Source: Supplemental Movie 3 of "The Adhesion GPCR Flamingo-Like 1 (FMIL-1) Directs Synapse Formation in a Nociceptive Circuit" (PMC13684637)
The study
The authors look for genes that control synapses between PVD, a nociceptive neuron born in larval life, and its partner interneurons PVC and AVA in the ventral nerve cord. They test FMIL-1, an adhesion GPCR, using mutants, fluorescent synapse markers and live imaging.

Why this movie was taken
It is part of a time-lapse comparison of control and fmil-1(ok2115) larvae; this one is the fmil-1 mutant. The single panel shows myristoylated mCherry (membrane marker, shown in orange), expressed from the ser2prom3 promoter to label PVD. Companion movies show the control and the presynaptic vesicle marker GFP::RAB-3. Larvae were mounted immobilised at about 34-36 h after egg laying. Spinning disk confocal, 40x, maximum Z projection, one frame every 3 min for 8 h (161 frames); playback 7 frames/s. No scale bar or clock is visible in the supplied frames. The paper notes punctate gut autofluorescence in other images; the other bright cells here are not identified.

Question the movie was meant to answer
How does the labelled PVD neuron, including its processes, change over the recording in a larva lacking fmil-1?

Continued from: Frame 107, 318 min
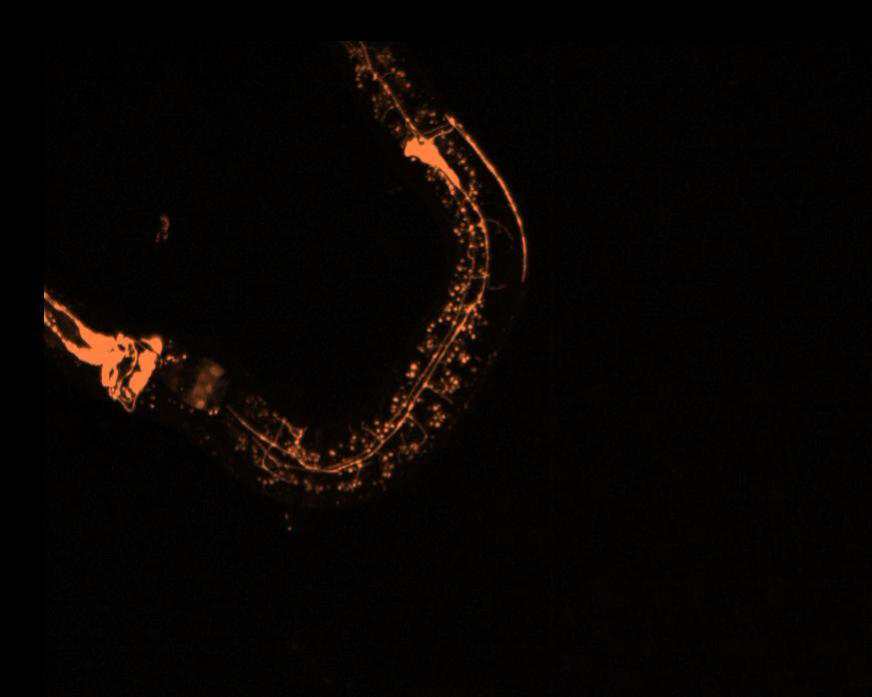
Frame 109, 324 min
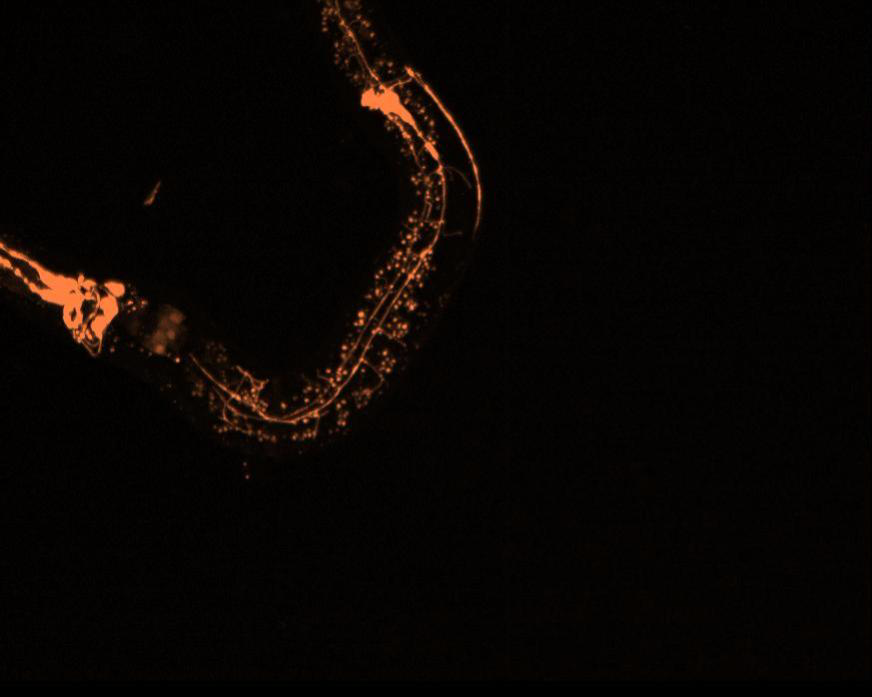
PVD keeps its new arbor in this mutant while the posterior trunk moves, probably through a weak body-wall contraction with a slight roll. At 321 min, ladder-like repeats appear between the cell body and axon, then vanish by 324 min. They are best read as moving structures caught in successive focal planes, not as new branches.

Afterwards the cell body looks shorter, and its formerly continuous taper gives way to a thinner stretch and a separate spindle-shaped swelling on or beside the dendrite. Two strands also separate here and in mid-body. The roll may have exposed part of the opposite PVD, perhaps even its cell body, but a local swelling of this dendrite is also possible; six minutes is too short to decide.

The stepped anterior branch and both cord-facing processes persist. The posterior one comes close to the axon, but the roll could explain this. The axon's endpoint holds, giving no evidence of growth or retraction without FMIL-1.

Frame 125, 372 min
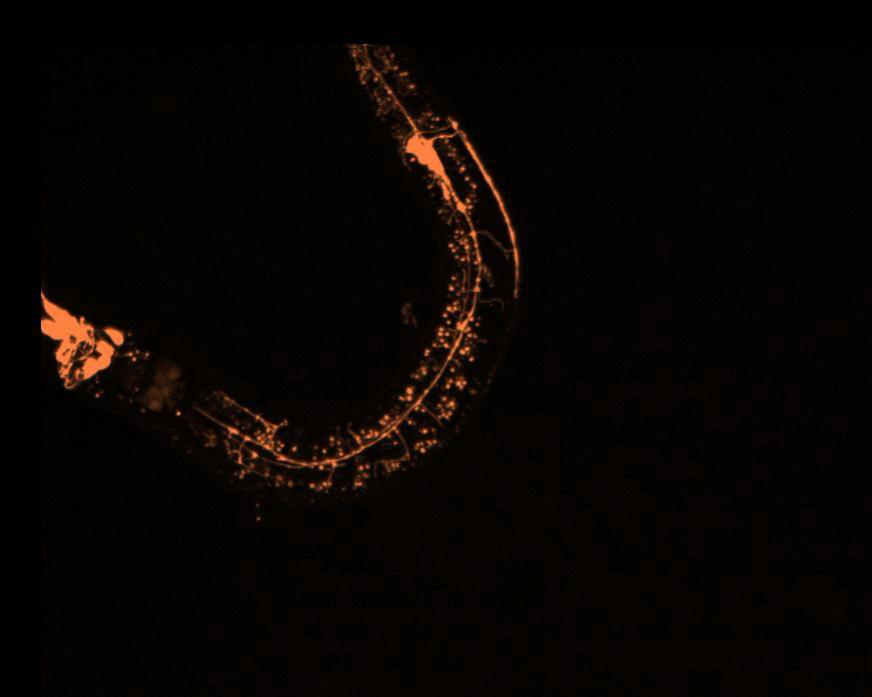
PVD is now building the higher-order part of its arbor in this mutant. Near the front, the stepped branch away from the cord is seen by about 342 min as a stem that turns and runs headward, nearly parallel to the primary dendrite, and it is still clearer by 360 min. This is the course of a tertiary branch, the base of a menorah. On the cord side, a mid-body side process now bends sharply back near its end, probably another secondary turning into a tertiary. The posterior process reaches the outline of the axon and seems to fork there, while its neighbour ends in a small hook.

A tail curl at 339 min briefly brings the whole tailward dendrite into view. It already carries side processes and runs to near a bright, compact spot in the tail, which may be another labelled cell, so branching is not confined to the front half.

The branches outlast this curl and renewed movement at 348 min, so growth explains them better than roll alone. The mid-body strands merge again, probably through posture, and the swelling ahead of the cell body remains unassigned.

The primary dendrite's front makes no clear advance, and the axon's end keeps its place. Without FMIL-1, dendrites keep branching while the axon neither extends nor retracts measurably.

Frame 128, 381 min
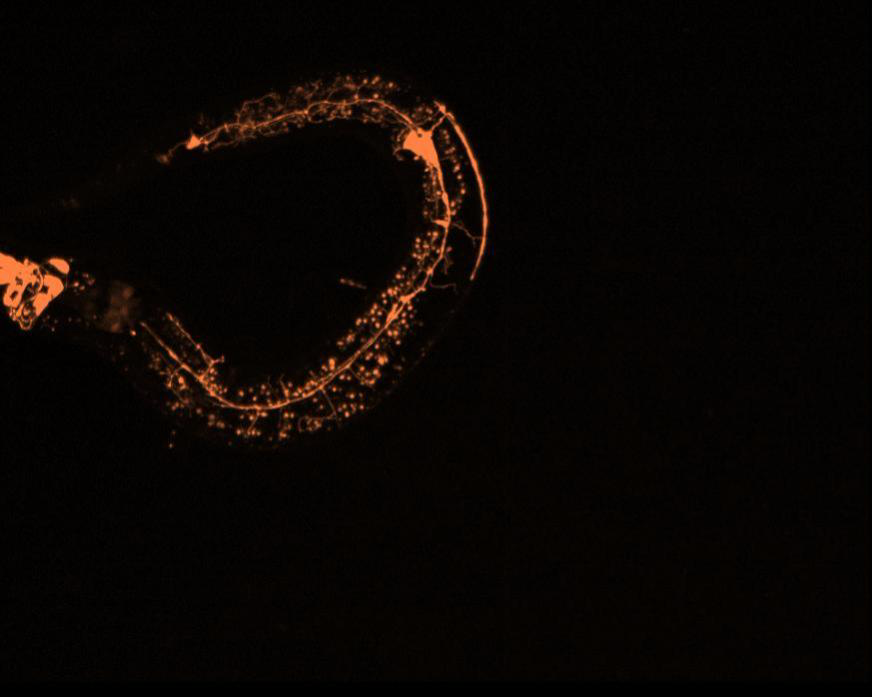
The larva makes a vigorous movement at the end of this interval, giving a second and clearer view of PVD's tailward arbor in this mutant. Little changes at 375 min. By 378 min the front trunk bends more sharply and more of the head enters view, and by 381 min the tail has curled round toward the head, so the body-wall muscles still contract strongly.

The tailward dendrite runs from the cell body to near the bright, compact spot in the tail, with a short labelled process leading beyond it, which fits a separate labelled cell. Wavy side processes flank the dendrite, as they did at 339 min, and several now look longer. Some growth in those 42 minutes is likely, although the tighter curl at 339 min could have hidden part of them.

The headward tertiary branch and the cord-facing processes survive the bending, and the posterior one still meets the axon's outline in this view. The mid-body strands part at 378 min and close again, as expected of a roll. The axon keeps its length and endpoint.

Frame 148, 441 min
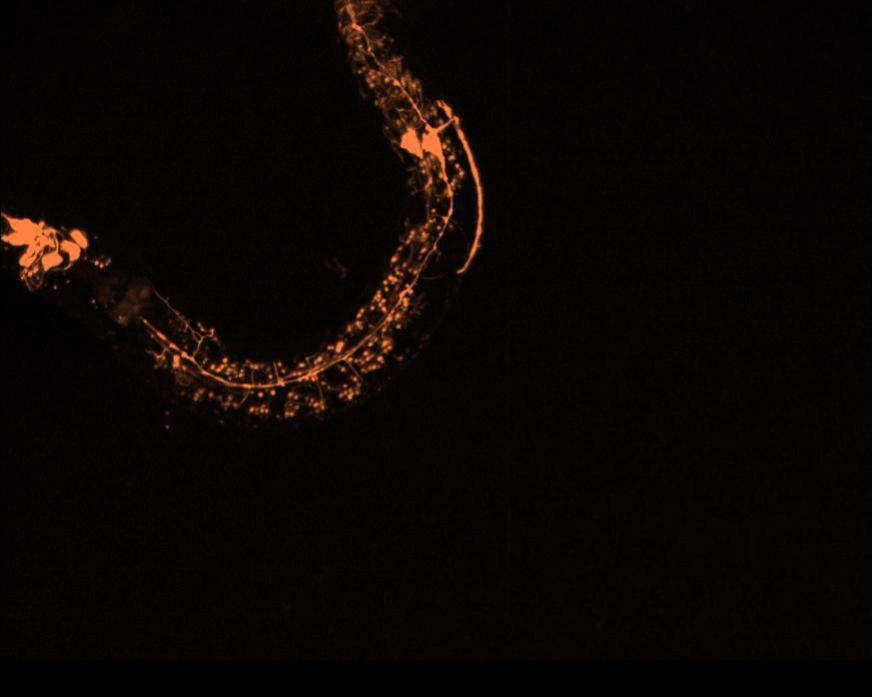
PVD's arbor is being elaborated more than lengthened in this mutant. Along mid-body, upright side processes now repeat on both sides of the headward dendrite, several ending among granule-like dots that could hide fine branches. Near the front, the stem away from the cord opens into a clearer T or Y, with a long headward arm and a short opposite one, as expected of a young menorah. The long arm lies nearer the pharynx by about 420 min but its length barely changes, so posture probably explains most of that shift.

The larva uncurls its tail by 384 min and lashes it again at 429 min, streaking the posterior trunk. A roll then separates two cell bodies by 432 min, still distinct at 441 min. The second is probably the opposite PVD, although a neighbour such as PDE is possible; this makes the earlier swelling farther forward less likely to be that cell body.

The axon signal looks thicker late on, perhaps from overlapping left and right axons, and its front end hooks inward as the body bends. It does not measurably advance or retract. The posterior cord-facing branch, which reached the axon's outline until about 414 min, has a thinner distal part by 420 min, before the roll, and is faint at the end. That could be early retraction as well as a changed view.

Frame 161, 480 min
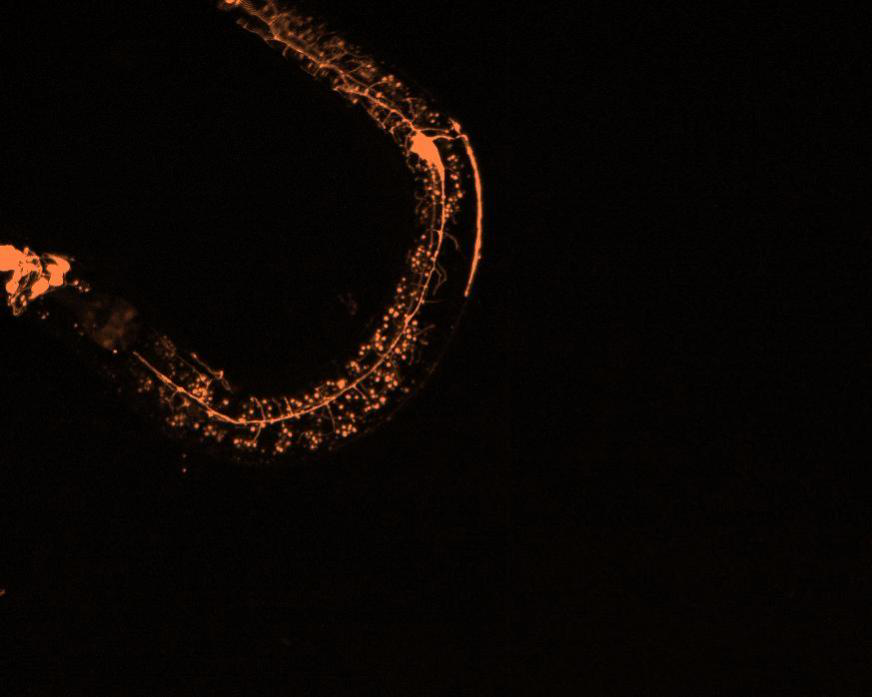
PVD ends the recording with its layout intact in this mutant, and most of what changes here is posture. The two cell bodies, still side by side at 447 min, overlap into one outline by about 453 min, as expected of a roll bringing left and right neurons into line. The cord-facing branches are visible again, bent or hooked near their ends. The posterior one now stops well short of the axon, whose outline it reached earlier, and it stays short from 453 to 480 min as posture changes. Its thin distal part has therefore probably retracted, which in other work is part of normal PVD branch dynamics [PMC8290545], though a part too faint to see is possible. Near the front, the young menorah's stem is lost among gut granules while part of its headward arm stays visible. Upright mid-body branches persist, and side processes line the tailward dendrite.

The larva straightens at 450 min and again at about 471 min, swinging its head out of the field, and has bent back by 453 and 477 min, so its muscles still work. The axon appears slightly longer from about 450 min, but this step comes with straightening and roll, only restores its earlier extent and does not continue, so I would not call it growth.

Without FMIL-1, PVD can therefore form, send out its axon and branch its dendrites. Subtle differences in timing or extent need matched controls, and synapses need the RAB-3 marker.

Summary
PVD senses harsh touch through branched dendrites under the skin. From other work, its single axon contacts the PVC and AVA command interneurons in the ventral cord. In this larva lacking FMIL-1, PVD was not recognisable from 0 to 66 min, and lost focus hid it at 69-78 min. A candidate cell body at 81 min became compact by about 111 min as membrane mCherry accumulated. A link to the ventral cord was visible from about 99 min, and by 141 min PVD had a headward dendrite, a fainter tailward one and an axon. The axon brightened in place until about 185 min, and its headward end never clearly advanced or retracted. The headward dendrite paused by about 200 min and gained a little more toward the pharynx by 306 min. Short spurs were seen by 234 min and side branches near the front by 246 min. Two secondary branches grew toward the cord from about 252 and 264 min, and a tertiary-like branch was clear by about 342 min. The tailward dendrite carried side processes by 339 min. By 480 min upright branches flanked both primary dendrites, while the branch that had reached the axon's outline probably drew back. Contractions and rolls repeatedly changed the view, yet the main processes persisted.

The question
The movie answers this partly. Without FMIL-1, PVD becomes visible, polarises, places its axon along the cord and builds dendrites from primary to probably tertiary order. Frames at 0, 141, 306, 342 and 480 min show this sequence; 234 and 480 min best show the axon holding its extent. The companion control larva follows the same order: a faint cell body by about 66 min, an axon that brightens in place with a stable end, and cord-facing branches from about 180 min. The mutant's cord-facing branches come later, but one animal of each, perhaps started at different ages, cannot show a delay. Birth and initial outgrowth are not dated, because reporter signal lags and focus failed at 69-78 min. Rolling, gut granules and overlap of left and right PVD limit branch and axon measurements, and membrane mCherry says nothing about synapses.

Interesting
1. The axon keeps its extent while dendrites branch for hours. The control axon also holds its end from about 132 min on, so this is probably normal early completion of outgrowth rather than a stall without FMIL-1. I am fairly sure of the stable end and moderately sure of this reading. Measure axon length against body landmarks in several controls and mutants, adding GFP::RAB-3 to see whether synapses assemble after extension stops.

2. Two secondary branches leave the dendrite near thickened points. In wild-type PVD at the third larval stage, actin-rich swellings appear 1-2 min before new branches [PMC8290545], too fast for 3-min frames; overlapping granules could also mimic them. Confidence is moderate. Image an actin marker at shorter intervals in fmil-1 and ask whether swellings still precede branches.

3. A second cell body separates by 432 min and overlaps the first by about 453 min. It is probably the opposite PVD, though PDE is possible. Two links to the cord and two parallel headward strands fit a left-right pair, and some apparent axon thickening would then be overlap. Confidence is moderate; label one PVD mosaically or examine the original z-stacks.

